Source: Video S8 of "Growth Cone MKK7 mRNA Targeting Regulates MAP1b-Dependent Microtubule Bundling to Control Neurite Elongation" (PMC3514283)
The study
The authors examine mRNAs in the neurites of mouse N1E-115 neuroblastoma cells, focusing on the mRNA for the kinase MKK7 and its two alternative 3'-UTRs (short UTR1, long UTR2).

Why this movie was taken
To test for local protein synthesis. Live differentiated cells on laminin express PalX2-Dendra2, a membrane-targeted green fluorophore, whose mRNA carries no MKK7 3'-UTR (top row, "/-"), 3'-UTR1 (middle) or 3'-UTR2 (bottom). Left column: DIC; right column: Dendra2 green fluorescence, colour-coded (warm high, cold low). One image was taken before bleaching; the growth cone and about 50 µm of neurite were then bleached with 488 nm laser light and filmed. The bleached region is much larger than the field shown. Pre- and post-bleach images are scaled differently, so their colours cannot be compared directly. The clock runs from -01:00 (pre-bleach) to 00:30; the caption gives minutes and the paper images to 30 min post-bleach, but the exact pre-bleach time is unclear. Scale bar 12 µm.

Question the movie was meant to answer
How does green fluorescence in the growth cone behave after bleaching, and does it differ between the three reporters?

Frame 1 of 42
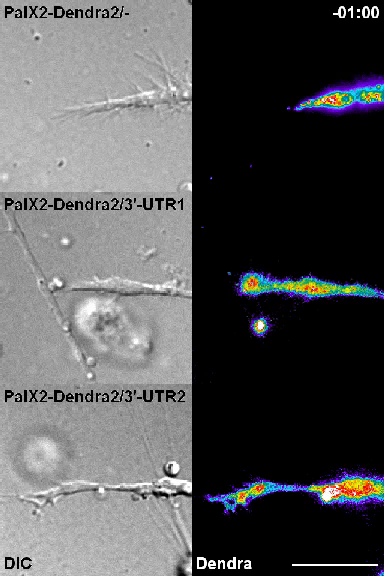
Each of these three neurites is the far end of a differentiated neuroblastoma cell, whose growth cone explores laminin with actin-based protrusions while its nucleus and most of its protein synthesis lie back in the soma. Proteins reach the tip by transport and diffusion along the neurite, or they can be made there if their mRNA is carried in and translated. 3'-UTRs often hold the sequences that direct such carriage, so here the reporter protein stays the same and only the UTR differs. Palmitoylation should anchor Dendra2 to membrane and slow its spread from the soma, and bleaching a long stretch of neurite lengthens that route further. New green signal at the tip would then favour local synthesis, although delivery of older protein and late-maturing chromophore could also contribute.

Before bleaching, all three growth cones already hold reporter, so neither UTR is needed for the protein to get there; this steady state cannot say where it was made. The control growth cone bears many fine filopodia, but its visible signal stops about 7 µm short of the end of its thin leading process, which is probably too thin to show at this display. The UTR1 neurite is slender and labelled along its length; the round spot at its end lies over a refractile bead beside the crossing neurite, so it may be partly debris. The UTR2 neurite narrows between a small branched tip and a signal-rich swelling. Signal mostly follows the thicker regions, probably reflecting more membrane there.

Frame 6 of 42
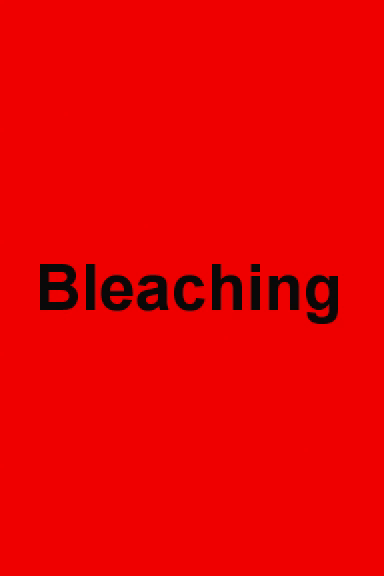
The growth cones are hidden behind a title card marking the bleach, so the movie does not show how the cells respond to it. The pre-bleach view is one held image, so it says nothing about how stable the neurites were.

Intense 488 nm light should destroy the green chromophore of the Dendra2 already in each distal neurite, and may convert some of it to the red form. Either way, the old protein stays in the membrane but no longer counts as green. The mRNA and ribosomes are probably largely spared, so any translation at the tip could continue. Reporter made before the bleach whose chromophore had not yet formed should also escape and turn green later.

Besides the sources of recovery already raised, some Dendra2 may return from a reversible dark state. Light damage could also suppress protein synthesis or make the growth cone retract, so its shape afterwards matters.

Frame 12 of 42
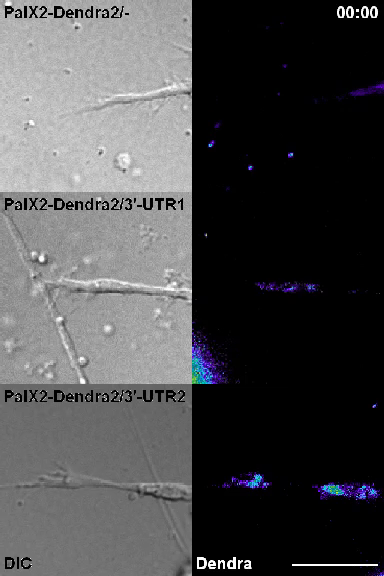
Bleaching has left each distal neurite with a small pool of green Dendra2, the baseline for any recovery. At this first time point the pool is probably mostly old protein that escaped the laser, so the differences between neurites say little yet about the UTRs. The control keeps faint signal only in the proximal shaft in view, while its tip is almost dark. Its field has been re-centred about 6 µm further out, and its leading process has grown about 4 µm since the pre-bleach image, so much of this dark part is thin or new process that showed no reporter before bleaching either. The UTR1 neurite keeps a weak, patchy stretch near its tip, and the UTR2 neurite keeps more, in the branched tip and the swelling, where thicker membrane-rich regions may simply hold more reporter. Because the starting levels differ, each neurite should be judged against its own baseline. The strong glow away from the UTR1 neurite has no matching cell in DIC, so it is probably out-of-focus material.

All three neurites remain extended, and the UTR2 neurite keeps its tip and swelling, so the light caused no gross collapse. Subtler damage, including to translation, cannot be excluded.

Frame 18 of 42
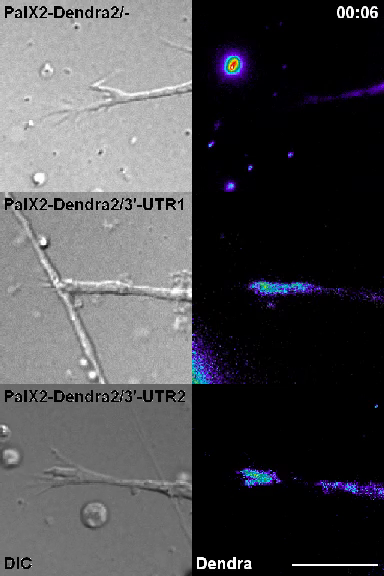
Within six minutes of the bleach, green Dendra2 recovers differently in the three neurites. The control's signal extends a little further from the shaft toward the tip, as expected if reporter spreads in from the soma side, but its branches stay almost dark. That growth cone has forked into two actively changing branches, so it is alive and the darkness is not from collapse.

The UTR1 neurite jumps in the first minute, then rises by roughly two-thirds. Its signal is strongest near the tip and weaker in the shaft, which fits a local source better than simple inflow, although a thicker tip could trap arriving reporter. The jump is probably too fast for post-bleach synthesis, since even a fast green protein took about 7 minutes to half-mature in yeast (PMC8938947). The unrelated glow in the same field nearly doubles in that minute too, so a focus or illumination change probably contributes.

The UTR2 cone more than doubles its signal by a steadier climb, while the stretch behind it stays dark. Its swelling thins and dims until about 00:04, then begins to recover. Export of old reporter could therefore feed the early gain, but explains the later one less well, when cone and swelling rise together.

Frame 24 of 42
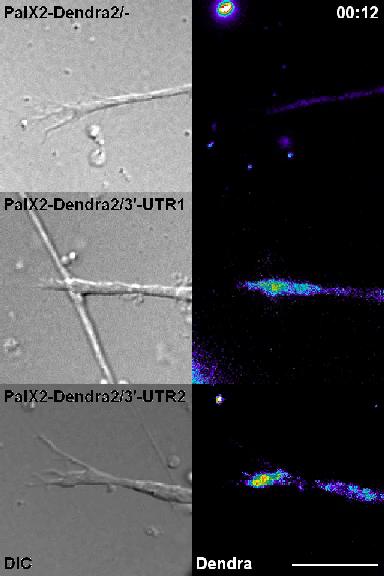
The UTR2 growth cone now builds the sharpest peak of green Dendra2. Its tip brightens steadily, most clearly around eight to ten minutes, while the stretch behind it stays nearly dark. Inflow from the soma should fill that stretch too, unless it holds too little membrane to show it, so local supply becomes more plausible than at six minutes. The cone is also extending a thin upper branch and reshaping, so membrane gathering could concentrate older reporter. The swelling has thickened and brightened again while the cone kept gaining, so the swelling's own pool is not simply being emptied into the tip.

The UTR1 tip gains total signal in a broadly similar proportion, but spreads it along a longer stretch instead of concentrating it, so its peak rises only slightly. Its signal stays strongest distally.

The control withdraws one branch and consolidates its shaft forward. Weak reporter reaches the growth-cone base by about ten minutes as the proximal shaft dims, which fits spreading along the membrane, but the fan of filopodia remains dark.

Late chromophore maturation of older protein may still contribute to these gains.

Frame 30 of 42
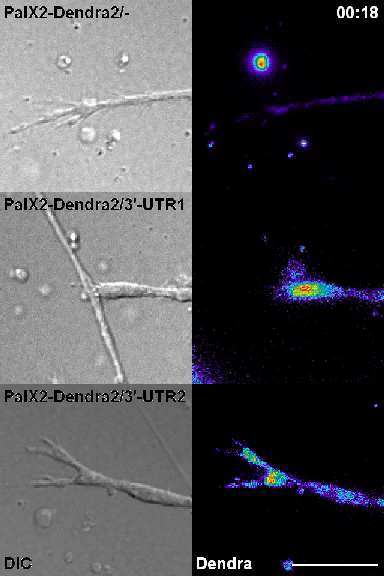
The UTR2 growth cone is shifting its weight into its upper branch, and Dendra2 goes with it. Signal first appears as a separate patch far out in that branch, then becomes continuous with the base and builds a second strong spot as the branch thickens and forks. The original pool meanwhile shrinks and draws back to the branch point, so part of this is probably reporter moving with membrane. The cone's total still rises by roughly half while the swelling does not dim, so shuffling within the cone cannot be the whole explanation. The neck behind the cone also fills weakly, so inflow is now possible and my earlier argument from a dark neck is weaker.

The UTR1 tip retracts, becoming short, thick and blunt, and its pool moves about 4 µm toward the soma. It drags the crossing neurite with it, bending it into a kink of between one and two micrometres, so the contact bears load. Peak signal climbs while the total stays nearly flat after 00:13, so this rise is mainly compaction. The sudden haze beside it is probably drifting debris.

The control shows the best contrast: its growth cone pushes out a long process, yet only faint reporter passes its base, consistent with slow spread from the shaft.

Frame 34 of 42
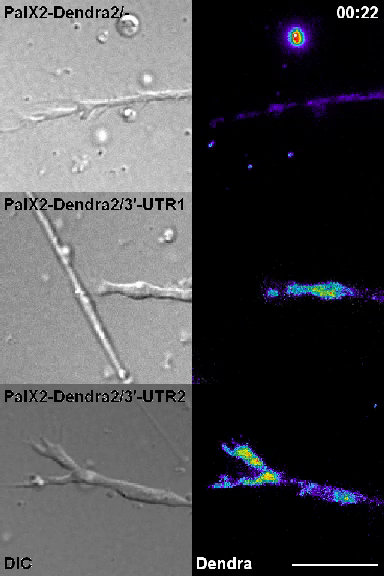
The control neurite is now supplying its newest process: after a pause of several minutes at the growth-cone base, Dendra2 advances past it and is traceable, faintly and with gaps, almost to the far end. This outward order fits reporter spreading along the membrane or carried with growth, so inflow alone can reach the tip. The intensity scale may differ between rows, so the weak display is not a measure of its relative gain.

The UTR2 growth cone now strengthens my case for local supply. Dendra2 rises in both branches as the upper one thickens, while the branch-point pool spreads but stays strong, the neck remains weak and the swelling does not dim. Moving old reporter from the base alone explains this less well than before, although inflow through the swelling and late maturation remain possible.

The UTR1 pool keeps moving toward the soma, nearly another 4 µm, while the tip lets go and the crossing neurite straightens and springs back. The compact peak lasts about three minutes, then dims as signal also stretches distally. The total hardly changes, which supports compaction as the main cause of the earlier peak. A small patch stays near the crossing neurite, perhaps on a thin adhesive tether.

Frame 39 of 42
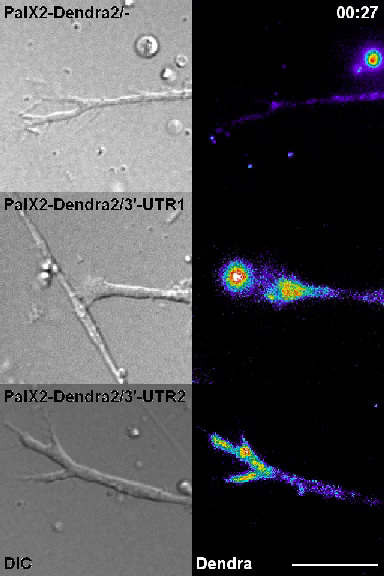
The UTR1 growth cone rebuilds itself against the crossing neurite. It spreads into a fan whose lower corner reaches that neurite near the earlier small patch, consistent with a lasting adhesion there. Dendra2 moves with it: over about two minutes the main pool shifts from the proximal bulge into the fan, while the shaft behind thins. Much of this is probably membrane flowing forward. The last rise in the fan is also uncertain because glowing debris lodges on the crossing neurite beside it. That neurite itself loses relief and looks thinner and pitted in the last two frames, the first sign that it may be failing.

The UTR2 cone pushes its upper branch outward and forks it, and Dendra2 follows, with a strong spot forming at the new fork. The lower branch shortens but keeps its signal. Meanwhile the swelling slims and dims by about as much as the cone gains, so forward export could now feed the cone, which weakens my previous case for local supply without excluding it.

The control cone also re-forks and spreads filopodia, yet its Dendra2 still fades from shaft to tip. Active growth alone therefore need not create a distal peak.

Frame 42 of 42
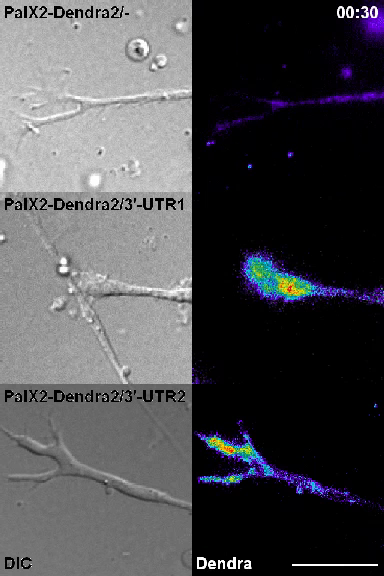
By thirty minutes the neurite crossing the UTR1 tip has broken up. It turns granular and ragged beside the cone at 00:28 and is only a faint, beaded trace afterwards, while the UTR1 shaft and nearby beads stay sharp, so this looks like degeneration or detachment rather than lost focus. The cause is not visible; earlier pulling by the tip is one possibility. The UTR1 cone spreads over the remains. Its main pool persists, but the second lobe overlaps the fading debris, so it cannot be counted as reporter gain.

The control neurite remains a gradient: Dendra2 is strongest in the shaft and weak, though more continuous, along its longer branch. Its filopodia keep reshaping, so a living, exploring cone without either UTR still shows mainly the supply expected from behind.

The UTR2 cone advances, re-extending the lower branch that had shortened. Reporter leaves the branch point and concentrates farther out in the upper branch, while spreading thinner along the lower. Its total ends close to that at 00:27, so this is mainly redistribution with membrane, not a burst of synthesis.

Both UTR neurites thus end with a distal peak that the control lacks, consistent with local translation. Single cells, reshaping and delayed chromophore maturation prevent proof or ranking of the UTRs; a translation inhibitor and many neurites would test it.

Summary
A neurite tip can receive protein from the soma or make it from mRNA carried to it. Here three reporters encode the same membrane-anchored Dendra2 and differ only in 3'-UTR. Before bleaching, all three growth cones hold the protein, although the control's thin leading process shows none. At 00:00 the control tip is almost dark, while the two UTR neurites keep weak residual pools.

The control then fills from the shaft outward, with signal near the growth-cone base by 00:10 and faintly along the longest process by 00:22. It remains a weak gradient at 00:30. The UTR1 neurite jumps within the first minute, partly a focus or illumination effect, then gains slowly. Its tip retracts and compacts around 00:18, kinking a crossing neurite, then lets go and spreads back against it as its signal moves forward; that neurite breaks up at 00:28. The UTR2 tip brightens while the stretch behind stays nearly dark (00:12), then signal builds in both branches (00:22). Later it concentrates distally as the swelling dims. All three cones keep remodelling, so they survived the bleach.

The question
After bleaching, green signal rises in all three neurites, but in different patterns. The control stays weak and strongest toward the shaft (frames 24, 34, 42), as expected from inflow. Both UTR neurites develop distal peaks with weaker signal behind them (frames 24, 42), the pattern expected if the UTRs support local synthesis. The best single stretch is UTR2 from 00:06 to 00:22, when the cone's displayed signal roughly triples while the swelling does not dim.

The movie therefore shows a difference clearly, but only partly answers where the protein came from. Starting pools differed (frame 12), the control's dark tip is partly thin, newly grown process, display scales may differ between rows, and compaction, forward membrane flow, dark-state return and late chromophore maturation could all contribute. One neurite per reporter cannot rank UTR1 against UTR2. Replicates with a translation inhibitor are needed; in hippocampal growth cones, anisomycin inhibited the recovery of a similar membrane-anchored Dendra reporter (PMC13440112).

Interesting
1. The UTR2 cone ends with more Dendra2 in its upper branch than its lower (frame 42), although both were labelled at 00:22. Membrane, or possibly translation, may favour the advancing branch. I am confident of the asymmetry, not its cause. A second membrane dye for ratio imaging, with mRNA tagging, would separate the two.

2. The UTR1 tip pulls a crossing neurite toward its own soma, lets it spring back, then broadens against it before that neurite fragments (frames 30, 34, 39, 42). Contact may carry tension and draw membrane forward. My confidence is high for the pulling, moderate for adhesion, and low for any link to the fragmentation or to synthesis. Placing cones against neurites or beads, with and without adhesion blockers, would test it.

3. The control's visible edge moves unevenly (frames 12, 24, 34): about 1 µm per minute to the growth-cone base, then a pause of several minutes before it enters the new process. The base may act as a membrane reservoir that fills first, or the process may only become thick enough to show. The speed is only approximate, because a display threshold sets the edge. Photoconverting Dendra2 in the shaft and following its red form would measure spread without counting new protein.

